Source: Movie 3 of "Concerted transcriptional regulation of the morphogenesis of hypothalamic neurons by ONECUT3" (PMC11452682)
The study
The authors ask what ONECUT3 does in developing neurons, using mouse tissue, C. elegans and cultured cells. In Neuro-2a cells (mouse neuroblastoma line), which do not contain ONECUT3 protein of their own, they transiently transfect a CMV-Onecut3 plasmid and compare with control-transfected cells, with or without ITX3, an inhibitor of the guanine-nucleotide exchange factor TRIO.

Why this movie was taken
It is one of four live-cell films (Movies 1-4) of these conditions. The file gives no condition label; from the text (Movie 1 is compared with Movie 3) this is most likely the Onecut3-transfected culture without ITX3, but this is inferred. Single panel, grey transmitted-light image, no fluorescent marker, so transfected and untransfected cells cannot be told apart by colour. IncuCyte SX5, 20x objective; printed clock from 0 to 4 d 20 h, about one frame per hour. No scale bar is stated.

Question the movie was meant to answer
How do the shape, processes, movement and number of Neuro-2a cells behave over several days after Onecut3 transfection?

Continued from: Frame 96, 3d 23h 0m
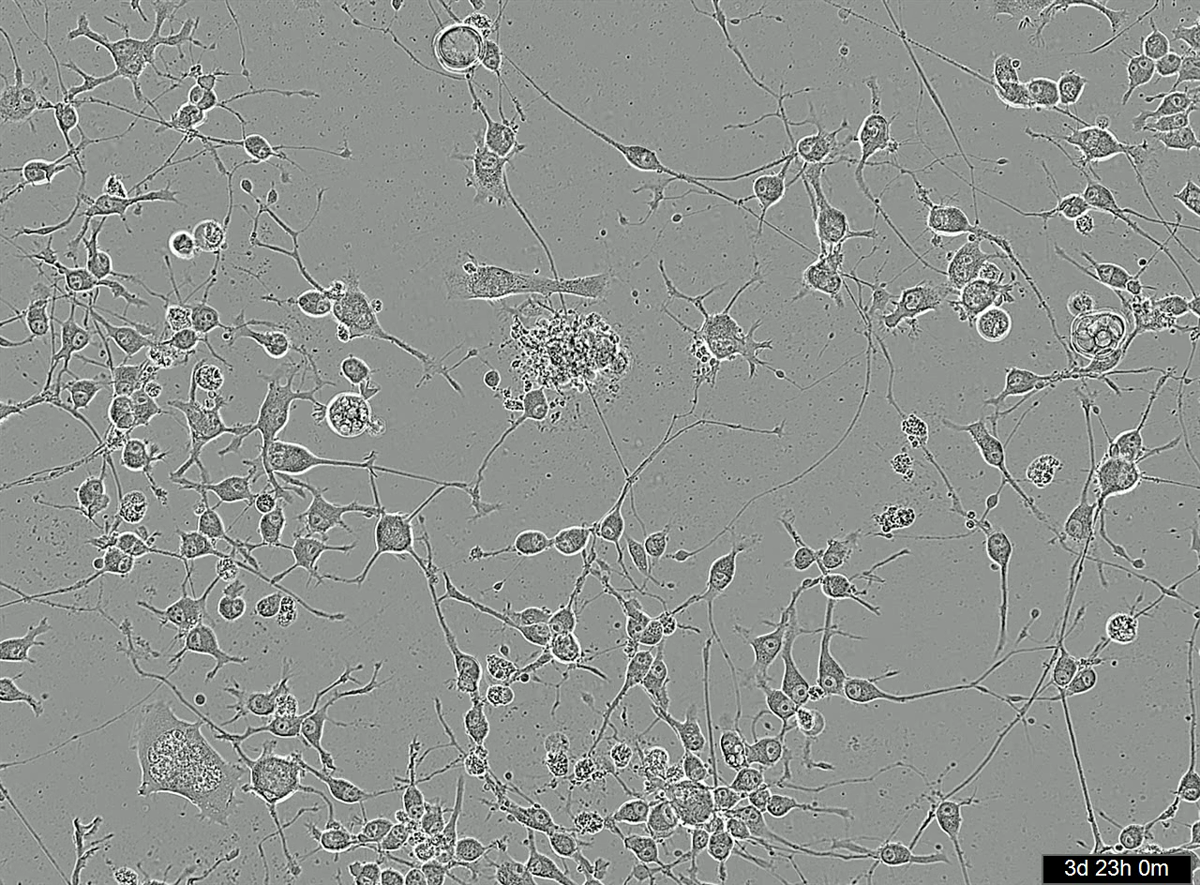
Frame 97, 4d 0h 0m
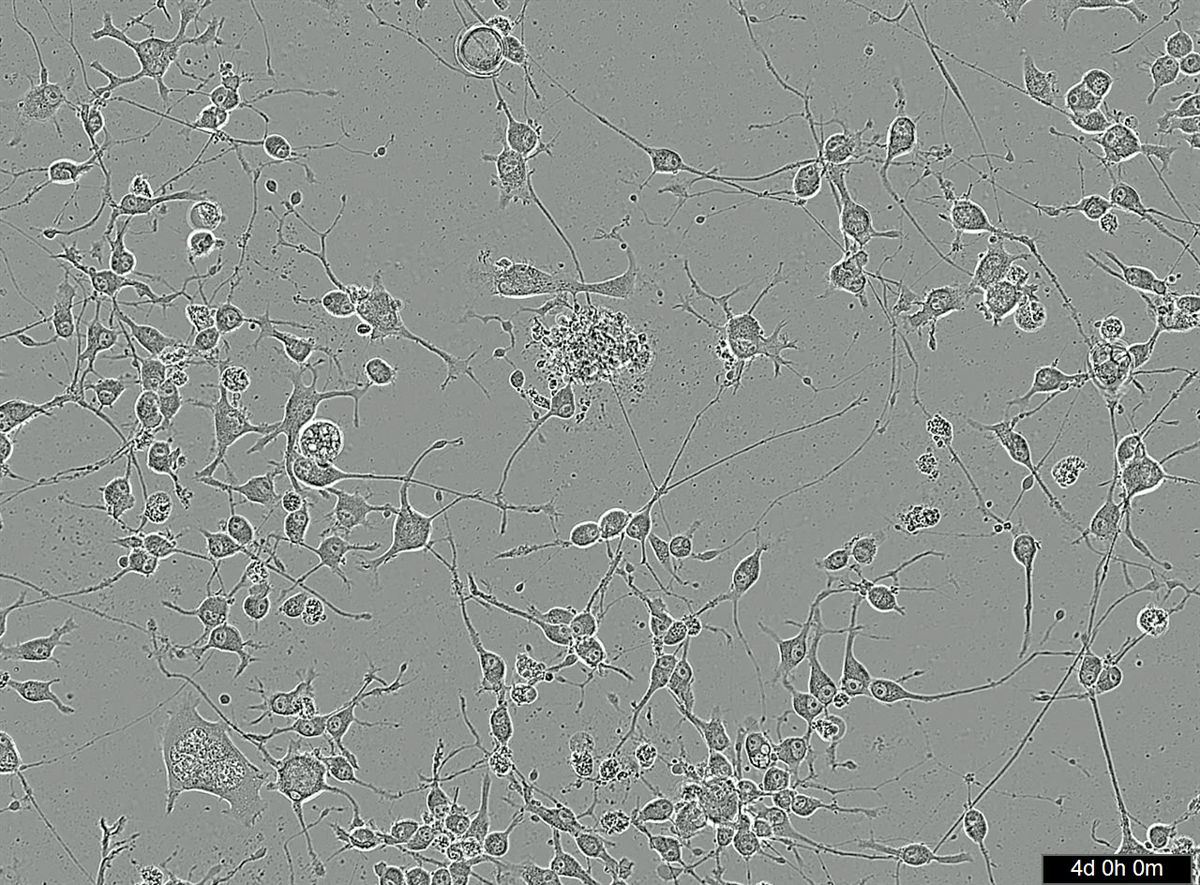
Neurite tips are advancing quickly while cell bodies are drawn along established tracks. The junction cell's rightward upper process lengthens and straightens, and its second branch now runs taut to the spiky cell beside the dead giant, probably combining growth-cone advance with rising tension. The pair closes up against the junction soma while its trailing process lies stretched out behind, as expected when somata translocate faster than their rear retracts.

The spindle cell redistributes its outgrowth: its upper process crosses the long neurite from the left cluster and grows into a curved, bulb-tipped extension, while its lower-left process shortens. Its downward link survives but thins.

The undivided vacuolated sphere loses its small protrusions and shifts more than a diameter, coming to rest against the left cluster, so it is weakly attached but intact. The right-hand vacuolated cell settles onto the neurite hub of its group, still round. The elongated cell beside the dead giant roughens at one end yet sends a thin process from the other, so local blebbing has not halted outgrowth.

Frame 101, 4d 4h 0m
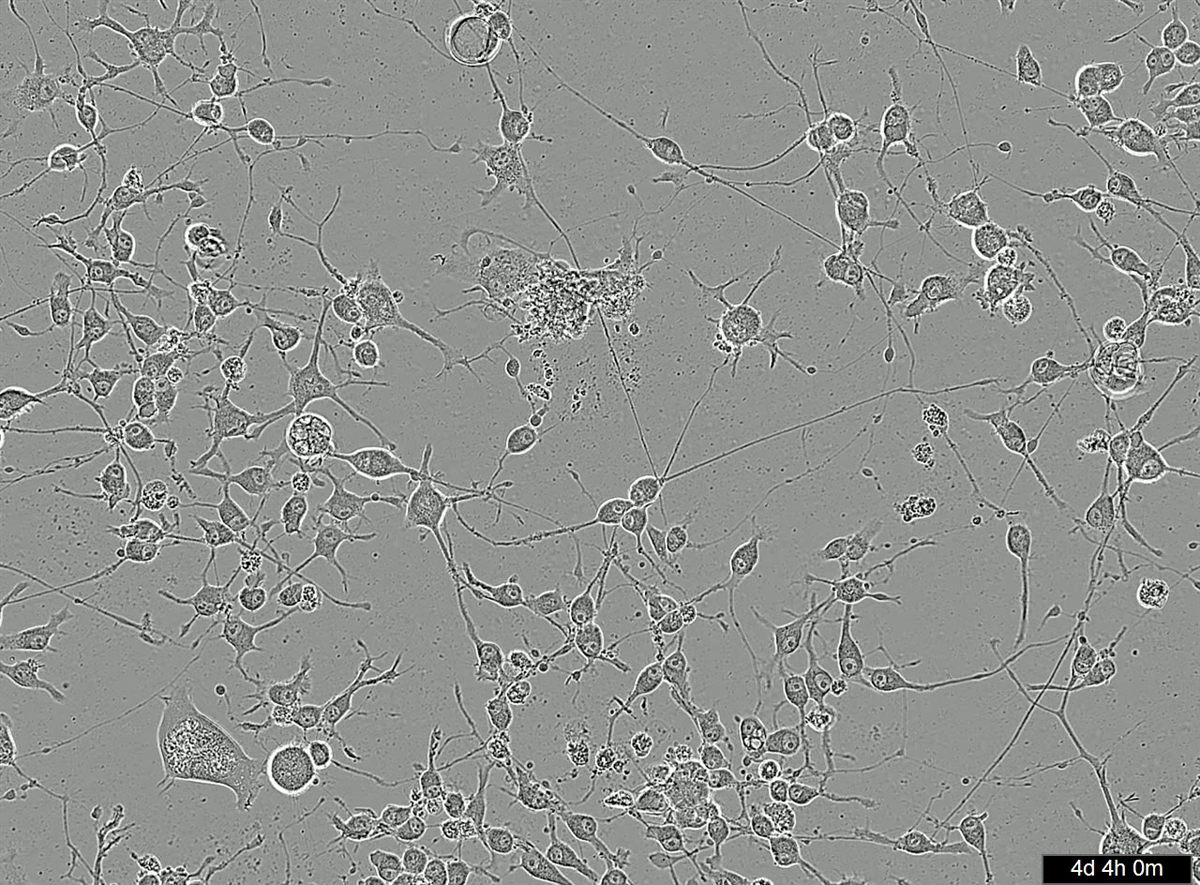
Soma translocation along established neurites is now clearest in the left cluster. The cell holding the long neurite beside the vacuolated sphere stays put until 4d 1h, then jumps along it by 4d 2h and comes to rest against the spindle cell, still trailing a thin process. Such a burst fits rear actomyosin contraction plus microtubule pulling on the nucleus. The small cell beside the dead giant likewise slides out of the debris toward its former trailing tip, reversing its direction.

The junction group's rightward neurite advances several cell-body lengths and by 4d 4h appears to reach the right-hand group, a new bridge. The spindle cell's bulb-tipped process instead shortens early, and its lower-left process lengthens, then is lost by 4d 4h.

The elongated cell beside the dead giant exchanges its polarised shape for a thin, broad skirt, probably Rac-type spreading. The lower-left giant's companion rounds into a smooth sphere by 4d 3h, still undivided: mitotic entry or reversible contraction. The right-hand vacuolated cell stays round on its hub.

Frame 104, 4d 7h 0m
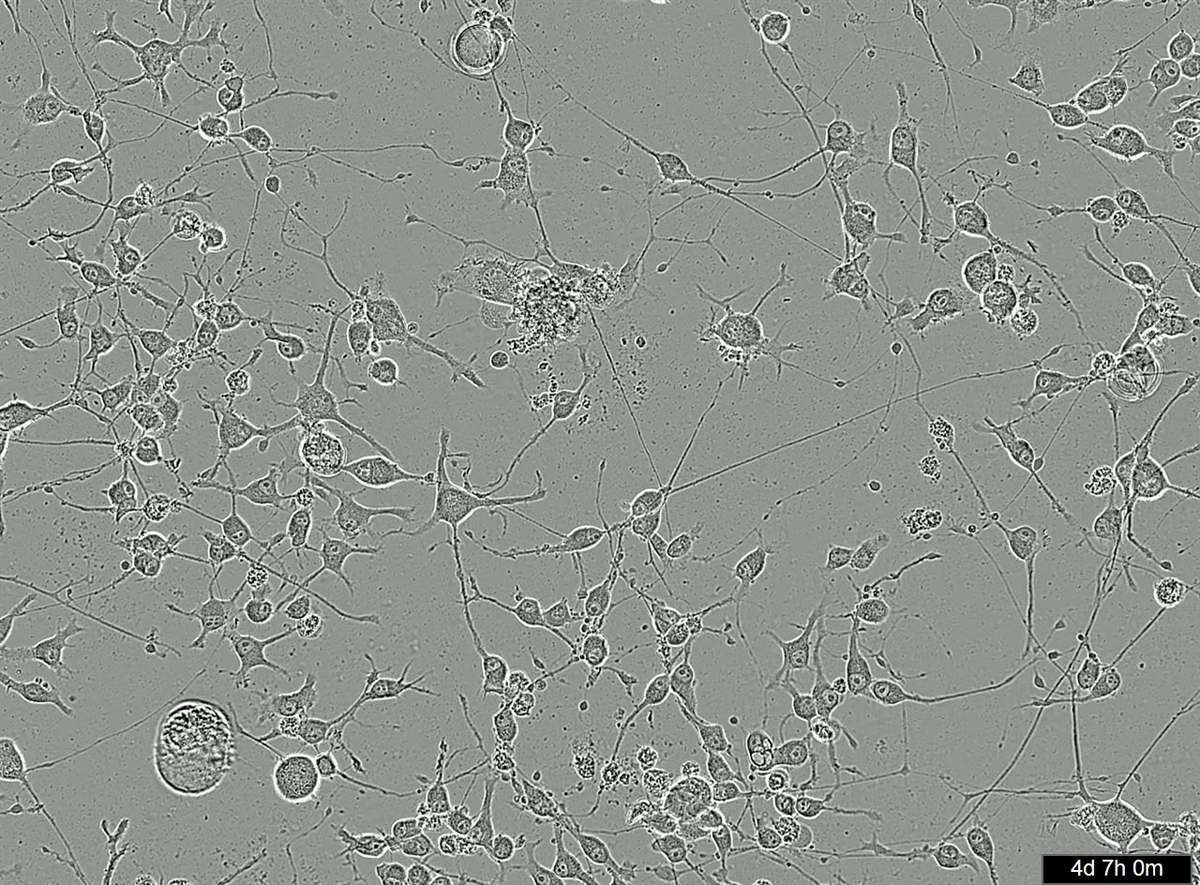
The lower-left giant loses its spread state abruptly. Within an hour it withdraws its skirt and becomes a granular sphere beside three smooth round bodies, probably cytoplasm squeezed through weak spots in a contracting cortex. By 4d 6h these are gone, reabsorbed or detached, and the sphere is larger; by 4d 7h it is a still larger, coarse, vacuolated oval with a fringed outline, so part of this enlargement may be the cell lifting out of focus. Failing volume control, perhaps early necrosis, is likely, and the earlier recovery did not last. Its round companion remains undivided.

Meanwhile, somata keep moving. In the upper-right pair, one soma elongates up its neurite by 4d 5h; a round cell, probably the same one, sits about four body lengths along it by 4d 6h, leaving its partner to flatten. One junction-group soma, probably the trailing member of the pair, slides back out along its leftward neurite in the last hour, while the rightward bridge holds. The small cell climbs back toward the debris, reversing again. Beside the dead giant, a long leftward process appears by 4d 7h, so outgrowth persists alongside failure.

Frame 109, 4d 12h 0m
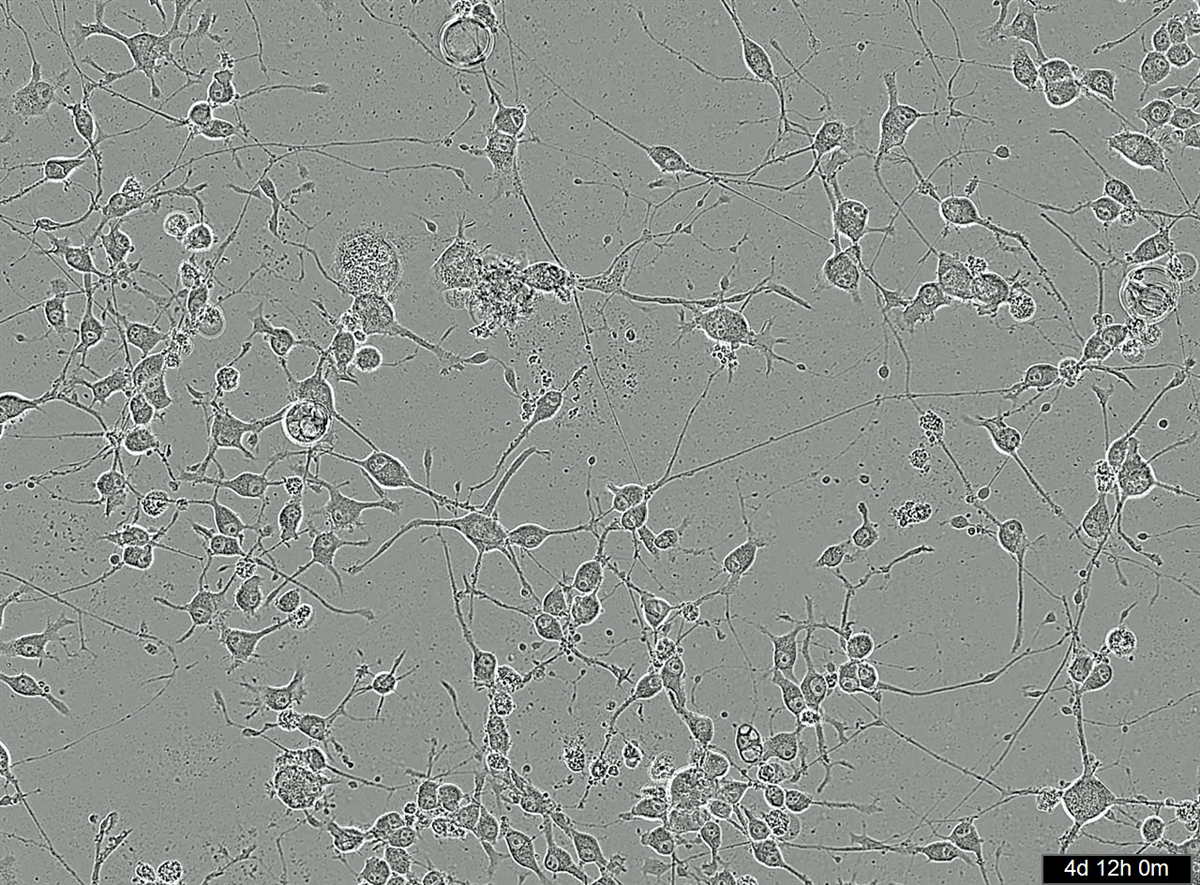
Loss of adhesion removes the failing lower-left giant from its site, while mobile cells keep redrawing the network. By 4d 8h its place is empty, and in the same hour a similar granular sphere appears against the left cluster's upper group, many cell-body lengths away; it is probably the detached giant after floating there. It then fades into a flatter granular disc, consistent with death, though recovery cannot be excluded. Its companion respreads from 4d 9h as one granular cell, favouring reversible contraction or failed division.

The junction-group soma continues along its leftward neurite, reaching the spindle cell by 4d 10h, so this soma probably returns to the cell it left half a day earlier. The spindle cell then releases its downward link and extends a long process leftward and another upward, so traction and cytoskeletal support appear to be redistributed.

Beside the dead giant, the leftward process is lost, but a thick neurite reaches the spiky cell by 4d 11h. The upper-right round soma becomes a spindle on its neurite by 4d 10h, confirming that it remained viable. Both vacuolated cells remain round and undivided.

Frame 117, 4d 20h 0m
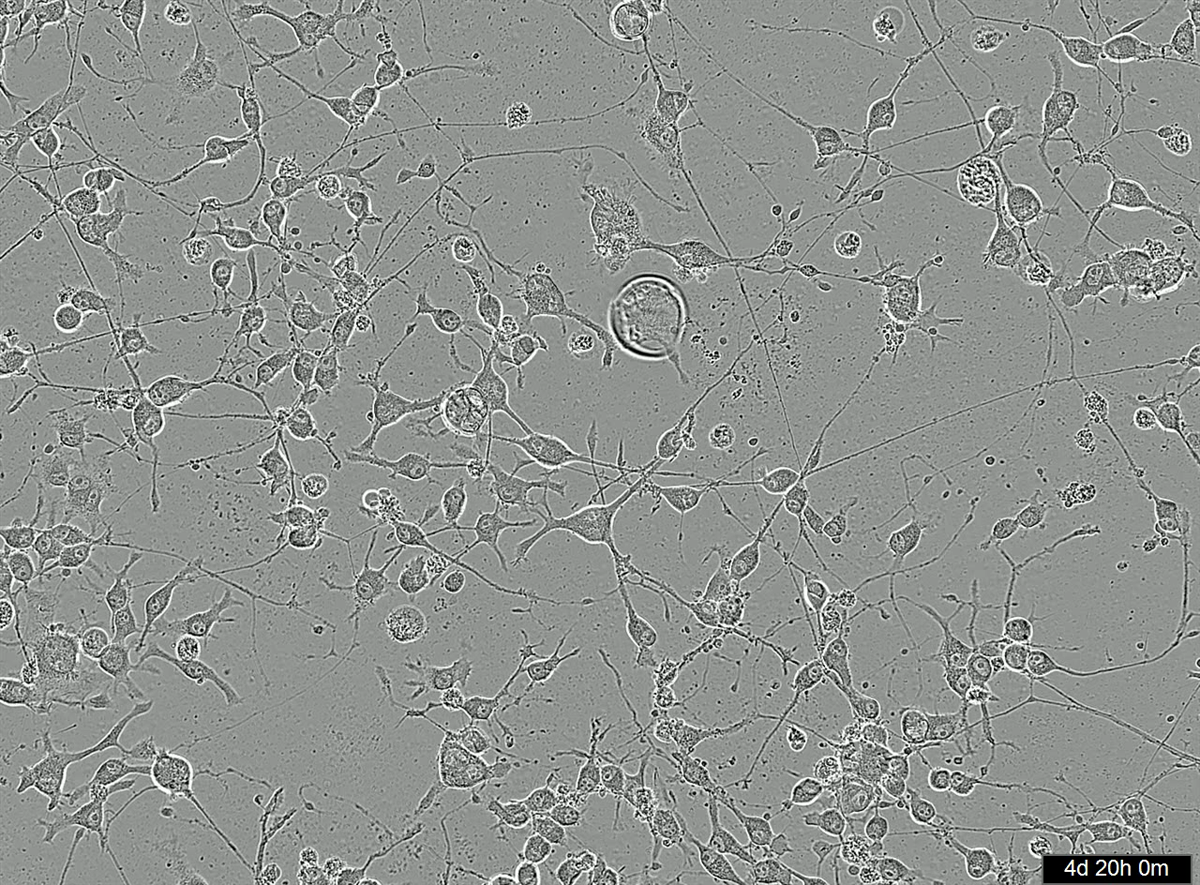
Adhesion now sorts living network cells from debris and failing cells. Between 4d 19h and 4d 20h the dead giant's remains and the granular disc that is probably the detached lower-left giant both disappear, while round granular bodies settle elsewhere and one large sphere comes to lie almost where the remains were. The whole view shifts by five or six cell bodies in that hour, so plate disturbance probably dislodged them, and cells newly visible at the left are not new growth. Attached cells beside the debris, the lower-left giant's companion and the junction group's long rightward bridge all hold, presumably through firmer substrate adhesions.

Before this, an elongated cell above the spindle cell slides down the spindle cell's upper process, steadily from about 4d 15h. The spindle cell shortens its leftward process and regrows a thick downward link to the soma below by 4d 19h. A lower-cluster cell withdraws its processes by 4d 17h and stays a granular sphere, probably dying. The left vacuolated cell's vacuoles enlarge without division. With transfected cells unmarked, ONECUT3's share in these events remains unknown.

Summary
Neuro-2a cells use one actin–microtubule machinery to divide, grow neurites and move, and over this movie its balance shifts. In the first 1 d 6 h the sparse cells mainly proliferate: they round up, divide and respread with short processes. From about 1 d 10 h many grow thin, branched, beaded neurites. The total length of long thin processes rises more than tenfold between 1 d 6 h and 2 d 0 h, then stays roughly level to 3 d 12 h, and groups are joined into a loose network by 2 d 21 h. Somata travel along neurites in bursts, resembling neuronal soma translocation. This movement makes bridges and breaks them, as at 3 d 20 h and 3 d 23 h. Individual neurites remain reversible: the spindle cell's upper process is a stump at 3 d 9 h, regrows by 3 d 11 h and thins to a beaded thread by 3 d 14 h. Two somata dock on this cell, leave it together from 3 d 20 h, and one probably returns by 4 d 10 h. Probable divisions continue at 3 d 8 h and 3 d 11 h, so neurite growth and cycling coexist in the culture. Death and vacuolation increase later, but long bridges persist to 4 d 20 h, when the view shifts and loose cells are displaced.

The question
The movie answers the descriptive question, and beside the study's other films it supports, but does not prove, an ONECUT3 effect. Cells change from short-processed spindle and multipolar forms (0 d 0 h) to a neurite-linked network (2 d 21 h, 3 d 9 h), with rapid soma movement along neurites (3 d 19 h–3 d 23 h, 4 d 1–2 h). The area covered by cells grows about 2.5-fold in two days. Movie 1, probably the control, grows about threefold to near-confluence; at the same covered area (about 0.43 of the field) it holds roughly a fifth of this film's long thin-process length. So crowding alone does not explain the neurites. Limits remain: Movie 1 starts about 1.6 times denser, is one field, and reaches that cover a day earlier. Needle-like crystals litter Movies 2 and 4 but not 1 or 3, as expected if those two wells received ITX3; this supports the inferred condition, but the needles prevent the same neurite measurement there, so TRIO dependence is not tested here. Transfected cells are unmarked, and medium depletion could contribute, since reduced serum pushes Neuro-2a cells toward G0/G1 arrest (PMC6282191).

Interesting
First, somata follow neurites, stop and reverse, sometimes breaking connections. Neurites may therefore serve as migration tracks as much as lasting contacts; alternating process growth and soma steps is how many neurons migrate (PMC7490296). I am confident of the movement, not its mechanism. Labelling nuclei, centrosomes and microtubules, imaging every few minutes and inhibiting myosin II or dynein would test it.

Second, several large cells fill with vacuoles yet survive for many hours; the lower-left giant respreads while vacuolated, and a top-right cell rounds and respreads repeatedly from 3 d 4 h. Active Rac1 alone can cause such macropinocytic vacuoles in other tumour cells (PMC4329815), but stress or lysosomal swelling is equally plausible. Confidence in this cause is low. Dextran uptake, LAMP1 staining and a Rac1 sensor in ONECUT3-tagged cells, with and without ITX3, would help.

Third, some large cells round for hours and respread undivided; the lower-left giant splits into three lobes at 16 h and merges again, while another cell gives four small bodies at 3 d 4 h. Failed cytokinesis and polyploidy are likely but unproven, since contraction or fragmentation can look similar. Histone and centrosome reporters would decide, and counting such events in the control films would show whether this is simply a trait of the line.

